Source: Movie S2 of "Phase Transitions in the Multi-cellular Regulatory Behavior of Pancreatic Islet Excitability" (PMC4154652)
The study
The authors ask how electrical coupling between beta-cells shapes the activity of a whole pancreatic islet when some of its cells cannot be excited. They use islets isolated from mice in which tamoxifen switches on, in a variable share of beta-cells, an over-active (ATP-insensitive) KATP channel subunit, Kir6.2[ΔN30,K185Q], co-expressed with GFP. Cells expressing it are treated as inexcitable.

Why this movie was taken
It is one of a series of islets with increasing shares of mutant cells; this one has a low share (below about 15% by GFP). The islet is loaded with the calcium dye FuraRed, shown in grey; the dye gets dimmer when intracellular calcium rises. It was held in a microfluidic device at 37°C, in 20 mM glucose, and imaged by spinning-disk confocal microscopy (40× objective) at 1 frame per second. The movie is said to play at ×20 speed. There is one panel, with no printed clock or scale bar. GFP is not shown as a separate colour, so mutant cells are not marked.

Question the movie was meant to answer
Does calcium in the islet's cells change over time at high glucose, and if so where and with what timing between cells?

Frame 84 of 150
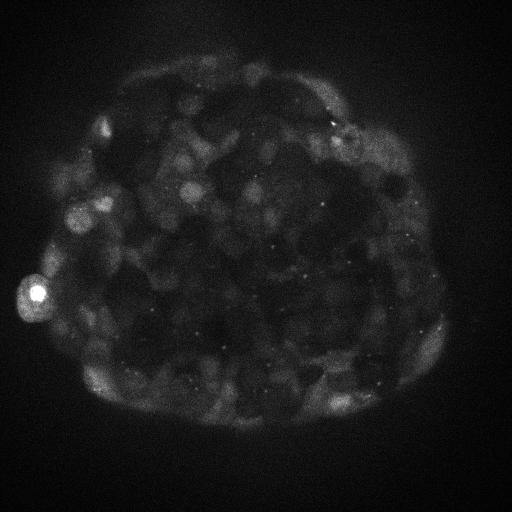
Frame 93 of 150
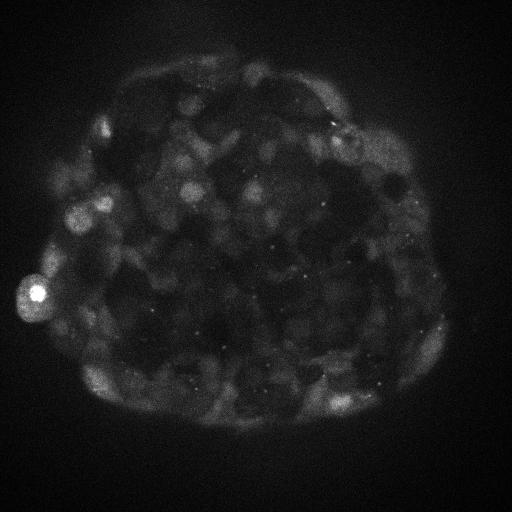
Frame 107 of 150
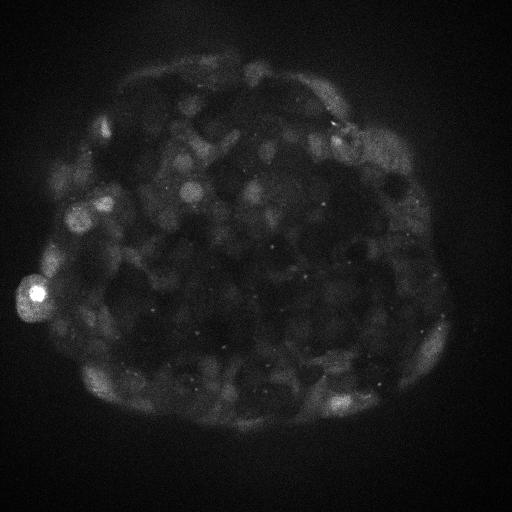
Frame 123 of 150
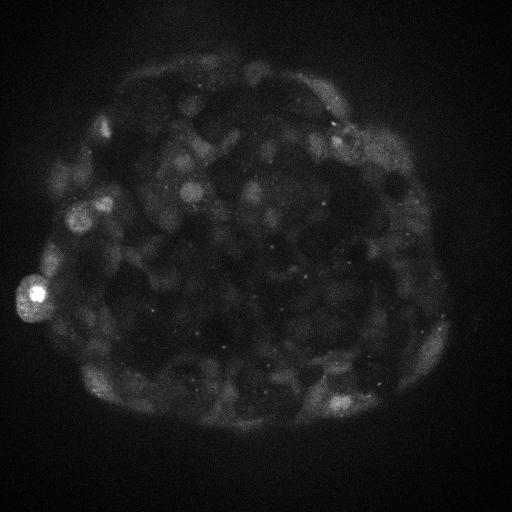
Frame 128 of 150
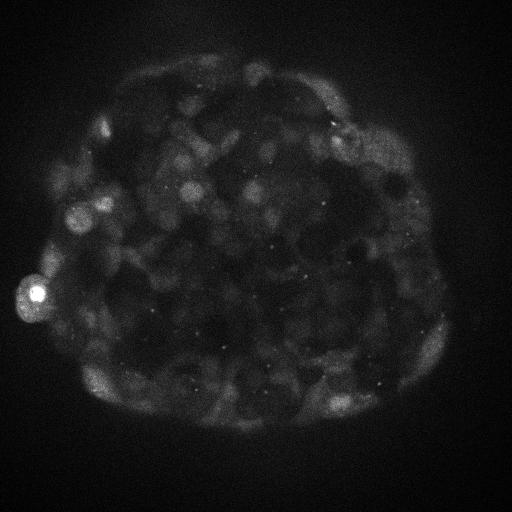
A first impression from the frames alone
One calcium wave stalls partway across an otherwise synchronised islet. After four islet-wide rises, the leading margin and some central cells raise calcium between about 103 and 107 s. FuraRed falls by about 10% there and by up to a quarter in the elongated cells, while cells beyond the bright inner group hold their level. The far cells rest about 39 s between rises instead of 22-23 s. The protruding cell changes little, so this is not global illumination. In general, gap-junction current must bring the next cells to threshold, so this looks like a single dropped beat at a weak link. Inexcitable cells draining current is an appealing cause at a mutant share near the propagation limit, but the mutants are unmarked and refractoriness or weaker drive would look the same.

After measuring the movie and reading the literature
One islet calcium wave fades before crossing
In one mouse islet containing a small share of mutant cells, one of six calcium waves started on its usual side but faded before the far side, and in the next wave the missed side rose first; the cause was not tested.

Beta-cells in an islet usually raise calcium as a wave crossing the tissue. The reader saw one wave that did not get across. In one of six events, in this one islet, that is correct.

What cannot be tested comes first. Blaming a weak link or mutant cells needs GFP in the same plane, altered coupling and more islets. None is available, so only the pattern is established.

I corrected sub-pixel drift and one dim frame (139) and divided the islet into 529 tiles. Near frames 19, 41, 63, 86 and 125, 97-114 of 164 upper-left tiles dip by more than 3%. Near frame 109 only 12 do, although 113 of 179 lower-right tiles dip. Searching every direction, the worst-served 40% of tiles reach 0.20 of usual amplitude at this beat, against 0.64 or more at the others. The loss is gradual, so 'fades' is better than 'stalls'. Opposite behaviour of the two sides argues against illumination or focus.

The far cells then waited 38.6 frames instead of 21-23. The lower right had led four of four earlier beats by 2-4 frames; the upper left led the next by 2.3. I infer that the rested side escaped first. Far-cell refractoriness is a poor explanation, because their rest before the failure was normal.

Several measurements limit this. Complete events recruited only 49-80% of all tiles at this threshold. The lower-left quadrant was not clearly spared (3.3% at the partial event, 2.0 and 2.8% at events 3 and 4). The returning wave was weak only towards the outer lower-right edge (0.24 in the last band); over the whole lower-right third it recruited 99 of 179 tiles, as at events 3 and 4. A cycle slip between two regions of different period fits nearly as well, and the file ends too early to judge the last rise.

The one suitable control, S1, completed 11 of 11 beats. The low-mutant simulation also completed 7 of 7, which does not favour the mutant explanation, and GFP-positive cells at low share are as active as neighbours.

The paper calls such islets almost fully synchronous and scores variance, which cannot see one missed beat. Figure 2B II is this islet, but its traces do not fit uniquely and suggest another time base, so I give times in frames.

Partial waves (PMC5743929) and changing wave axes (PMC11820133) are known. What remains is one faded wave followed by one beat led from the missed side: a measured single case of a known kind.

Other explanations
1. Cycle slip between two regions with different intrinsic periods (about 25%). For: 19-24 frames lower right against 38.6 upper left around the slip; the last rise (~146) is again mainly lower right (5.1 vs 1.2%), though the file ends before the upper left can be judged. Against: four earlier beats with the same side leading. Not separable from the first explanation in one slip.
2. Mutant cells draining current (about 15% as the specific cause; untested). For: genotype, and 11 of 11 complete beats in the one control. Against: simulated low-mutant islet 7 of 7 complete, graded fading, and Fig. S4, where GFP+ cells at low share are as active as neighbours.
3. Refractory far cells (about 10%): they had rested 22-24 frames, their normal interval.
4. Out-of-plane effects (about 10%): untestable in one plane, but the in-plane far cells did not rise.
5. Illumination, focus, drift or bleaching (<3%): opposite amplitudes on the two sides, drift <1 px, null windows at noise. The residual 0.9% upper-left dip may be scattered light, since background below the islet dips too.

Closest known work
Nearest: PMC5743929 (opened, passages). Same: islet calcium waves range from local to global in size. Differs: slices without this mutation, 8 mM glucose, fast oscillations; the passages read do not follow a failed wave and its successor.
PMC11820133 (opened, passages). Same: wave axis changes between oscillations, substantial in 57% of 25 islets. Differs: not tied to a failed wave in the passages read.
PMC8118513, PMC5040430 and PMC3554663 opened in passages: no dropped beat found there.
PMC10803032, PMC10557430: abstract openings only. The Benninger 2008 and 2014 wave papers were not read.
Left as new: only the sequence of a faded wave followed by a beat led from the missed side, seen once.

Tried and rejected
Illumination dip at frame 139: real, outside the event. A sharp block line: not found, the fading is graded. A full mirror image in event 6: rejected, since only the outer bands are weak. Placing Figure 2B II in the movie: no unique fit (a check gave no output). Per-tile time-of-minimum maps were noisy in dim tiles, and the lower-left onset at event 5 is poorly defined (101.2, range 100.0-106.1). Protruding cell as control: rejected. Mutant-cell cause: untestable here.

